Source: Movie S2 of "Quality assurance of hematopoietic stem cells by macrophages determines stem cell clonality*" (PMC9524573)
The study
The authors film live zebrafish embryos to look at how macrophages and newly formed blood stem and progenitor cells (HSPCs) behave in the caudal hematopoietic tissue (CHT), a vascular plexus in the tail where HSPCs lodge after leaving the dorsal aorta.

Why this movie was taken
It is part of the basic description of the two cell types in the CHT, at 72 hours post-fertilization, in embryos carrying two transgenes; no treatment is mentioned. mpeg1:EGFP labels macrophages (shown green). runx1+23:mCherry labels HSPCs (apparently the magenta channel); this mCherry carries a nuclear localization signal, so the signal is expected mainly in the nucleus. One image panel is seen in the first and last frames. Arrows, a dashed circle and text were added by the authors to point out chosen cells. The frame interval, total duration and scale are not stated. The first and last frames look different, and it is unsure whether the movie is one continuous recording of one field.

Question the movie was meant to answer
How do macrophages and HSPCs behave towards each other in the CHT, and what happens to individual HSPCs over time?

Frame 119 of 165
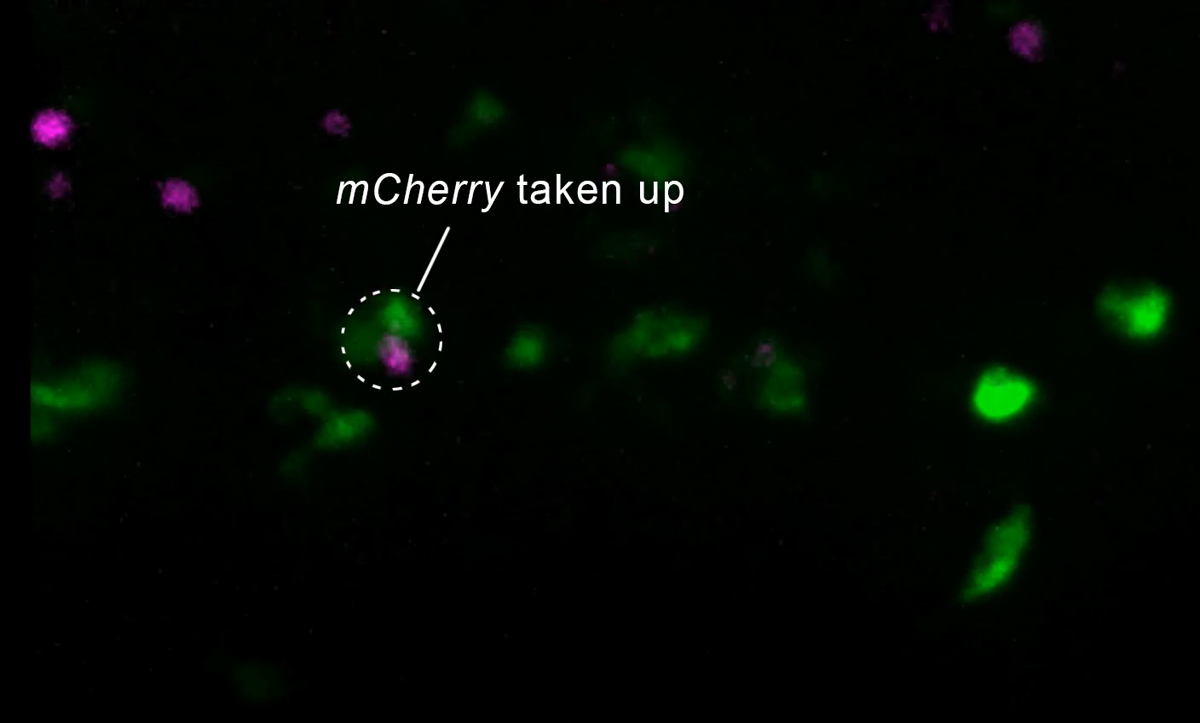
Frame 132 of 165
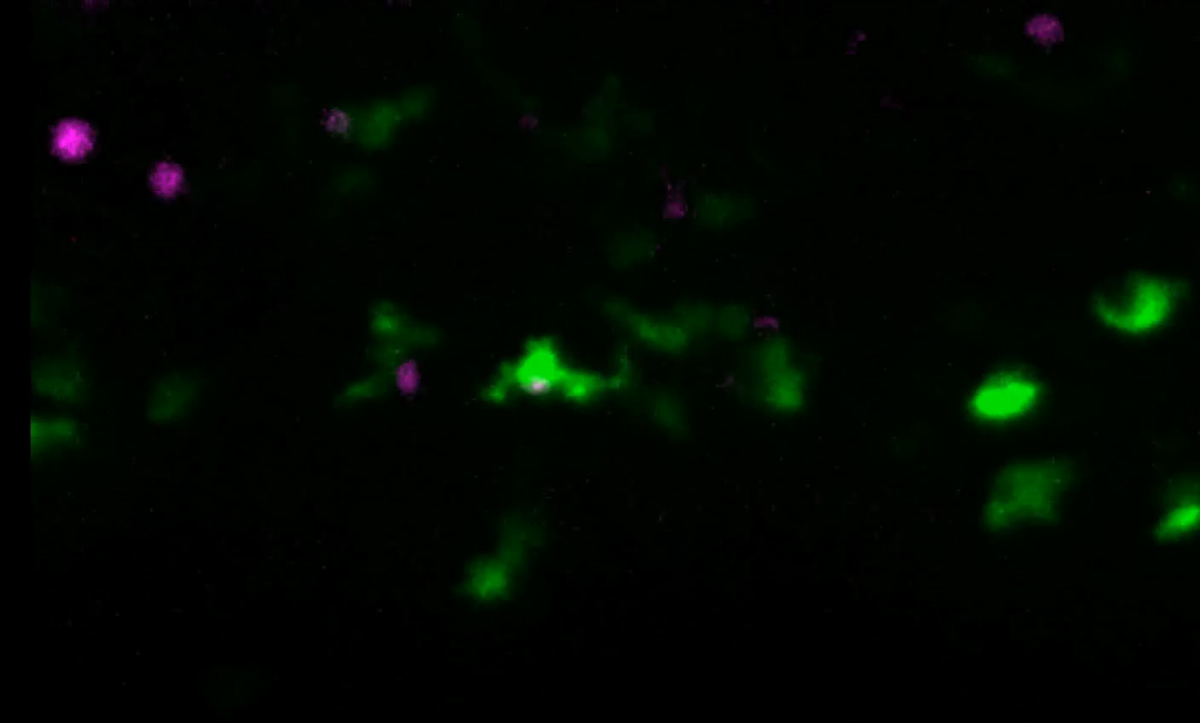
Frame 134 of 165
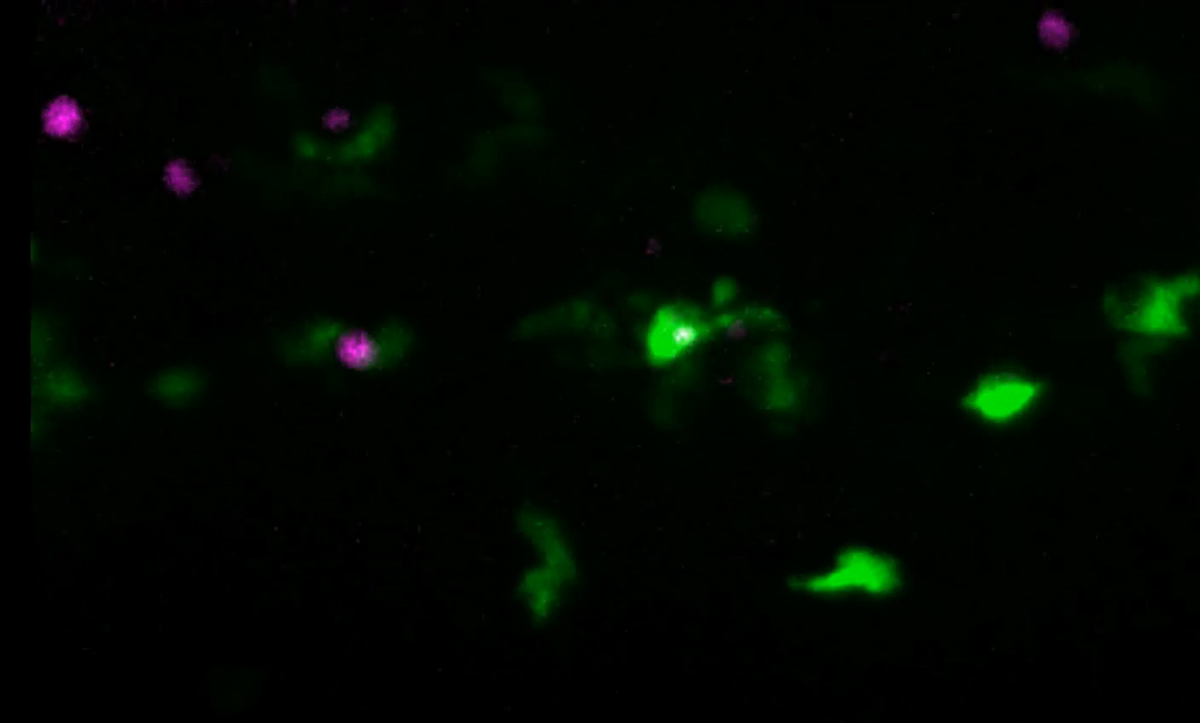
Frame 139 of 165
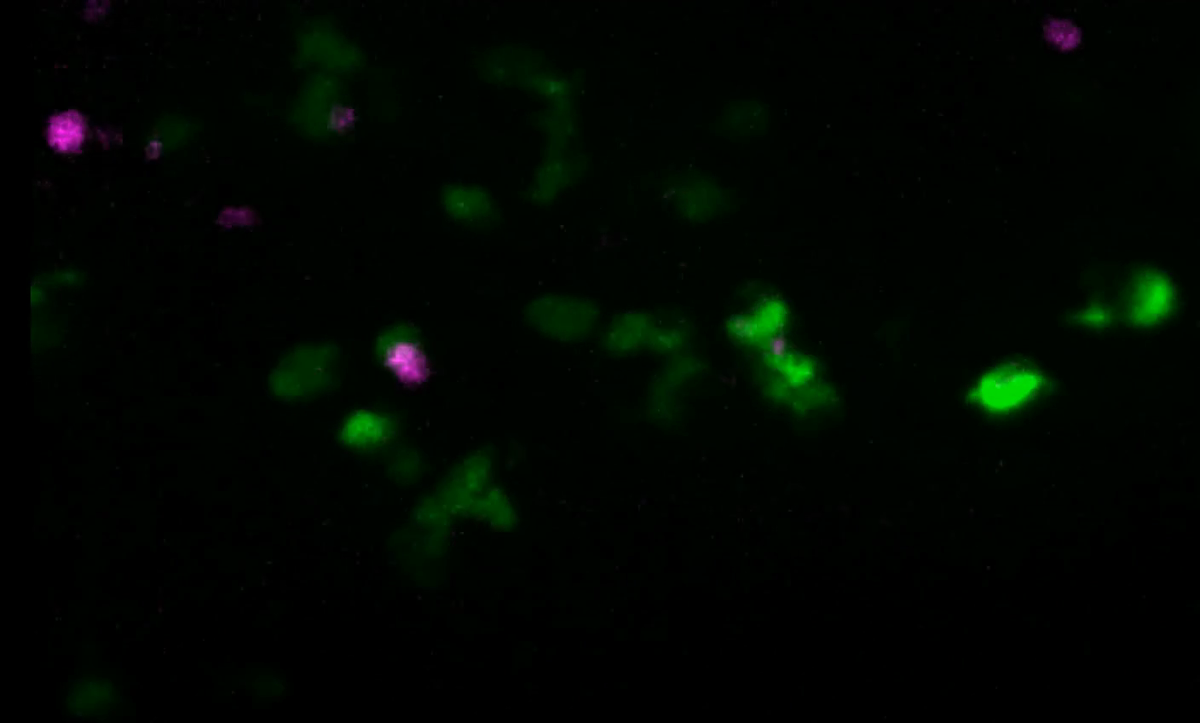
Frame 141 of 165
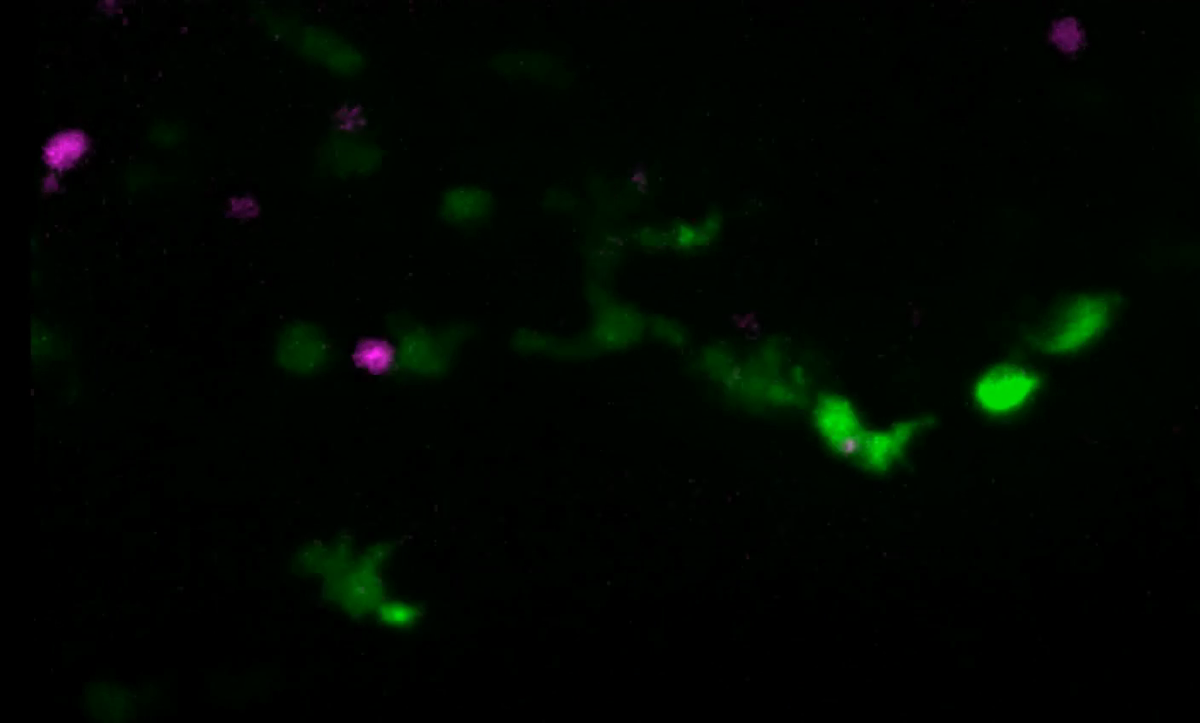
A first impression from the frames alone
A bright, compact mCherry bite from a living HSPC, although the reporter is nuclear-localized. Seen: mCherry lies in two places over the macrophage during the engagement. The HSPC then reappears whole, while a small bright spot travels with the macrophage through several shapes and cell lengths. Established: an NLS reporter should be weak in cytoplasm, so a cytoplasmic nibble should be dim. Inference: the piece may carry nuclear material (a bleb or micronucleus), a locally concentrated pool of reporter, or a fragment of a different, small HSPC. The donor later divides, so any nuclear loss was tolerated. Pinching-off was not seen, so the donor is not proven.

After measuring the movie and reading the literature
Macrophage carries off a bright stem-cell fragment
In one filmed event, after touching a blood stem cell in a live fish embryo, a macrophage moves away carrying a small spot of the stem cells' red label that is at first nearly as bright as a nucleus, but the movie does not show whose material it is or whether it is nuclear.

Macrophages in the fish tail blood niche touch new stem cells, and the authors separate grooming, a bite the cell survives, from dooming, whole engulfment. Movie S2 shows both. The first reader asked why the groomed bite is bright when the reporter is sent to the nucleus. The tests that would answer this (seeing the piece leave, a DNA or histone label, the carrier seen empty, a focus-free donor total) cannot be run on this movie. What follows rests on one event.

The cargo is real. After the labelled contact one macrophage carries a compact mCherry body over about fifteen HSPC diameters, in 18 of 18 frames from 129 to 146. It has half the width of the HSPC signal, at first 92% of its peak, and 19-27% of its integrated signal. Bright EGFP alone gives no mCherry. The marked HSPC stays round and forms two bodies at 156-157, which fade from view by 162.

Where the cargo came from is untested. The nine frames of engagement are one held time point. The carrier cannot be recognised before it. For the authors' label: nearby macrophages at 98-118 showed no separate spot, though overlap could hide one in three frames, and a second lobe lies by the donor at frame 120. Against it: the spot is five times brighter than that lobe; the donor's median rises from 107,000 to 133,000, and to about 126,000 with its dim later frames added; a reference cell also rises, so a loss of a fifth is disfavoured, not excluded. Movie S3 shows a macrophage already holding mCherry lumps, though dimmer. I put donor origin at even odds.

The nuclear inference is reasonable but weak. The transgene is NLS-mCherry and the donor has no visible halo, but the display cuts dim signal. A vesicle can concentrate reporter: Movie S1 puncta exceed the HSPC in some frames, though not early ones, and macrophages package cytosolic protein from live cells. A remnant of another doomed HSPC would also be bright. Histone and DNA inside trogocytosed bodies are already printed for T cells and cancer cells.

The source paper reports this bite in its text and caption and shows similar lumps in sorted macrophages. It calls the material cytoplasmic and, in what I read, does not comment on the NLS; Figs 3-4 and Supp Figs 4-5 were not opened. The mismatch is a question for the authors, not a finding. A tolerated nuclear bite here stands at about 10%.

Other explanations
1. Spot preloaded, or from another HSPC eaten earlier: about 45%. For: carrier untraceable before frame 120; no donor loss; Movie S3 has a loaded macrophage with no bite in view; the paper reports 13% of contacted HSPCs doomed in 3 hours. Against: no loaded carrier seen nearby at 98-118; lobe beside the donor at 120; Movie S3 lumps are dim, unlike this spot.
2. Nuclear bleb or micronucleus from the marked HSPC: about 12%. For: NLS reporter; donor profile falls to about 1% by 26 px with no halo; initial spot peak near nuclear peak. Against: no donor loss, no pinching seen, no DNA or histone label, display black level hides dim cytoplasm.
3. Non-nuclear reporter from the marked HSPC concentrated in a vesicle: about 38%. For: authors' reading; partial Movie S1 analogue. Against: little reporter should be outside the nucleus; Movie S3 inclusions are dim.
4. Bleed-through, autofluorescence, compression, or a live HSPC overlapping in depth: together about 5%. Against: a check control; R/B constant near 1.05 in magenta pixels; the spot co-moves through many shapes.

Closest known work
Nearest: PMC9524573 (source, opened): the same event, labelled grooming; differs only in calling the material cytoplasmic and not discussing the NLS. PMC11967428 (opened by passages): cultured breast cancer cells acquire T-cell bodies with H2B-GFP and genomic DNA by trogocytosis; the precedent for nuclear material in a bite; differs in cell types and in vitro setting. PMC12012832 (opened by passages): same group; macrophages sample part of an HSPC without killing it; nuclear content not discussed in passages returned. PMC13253326 (opened by passages): macrophages pinch cytosolic ZsGreen from live cells as submicrometre puncta. PMC13079925 (opened by passages): fly border cells nibble nurse cells; nuclear damage with lethal bites. Left as new: only the unanswered question of why a nuclear reporter is so bright in this one piece.

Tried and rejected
Bleed-through: rejected, 5 of 5 frames. Repeated frames: 31 frozen transitions; contact reduces to one time point. Donor loss: none measured, which speaks against a large bite, but focus drift limits the test. Preloaded carrier at 98-118: none found apart from the parked doomed-eater at 98-100; the same detector finds that parcel and the spot, but overlap at 102, 104 and 114 could hide one. Bright macrophages at 103 and 105, clear of the donor, had no spot; identity with the carrier unproven. A first detector contaminated by overlay text was discarded for text-bearing frames. Movie S1 puncta comparison used unequal smoothing and is mixed across frames.

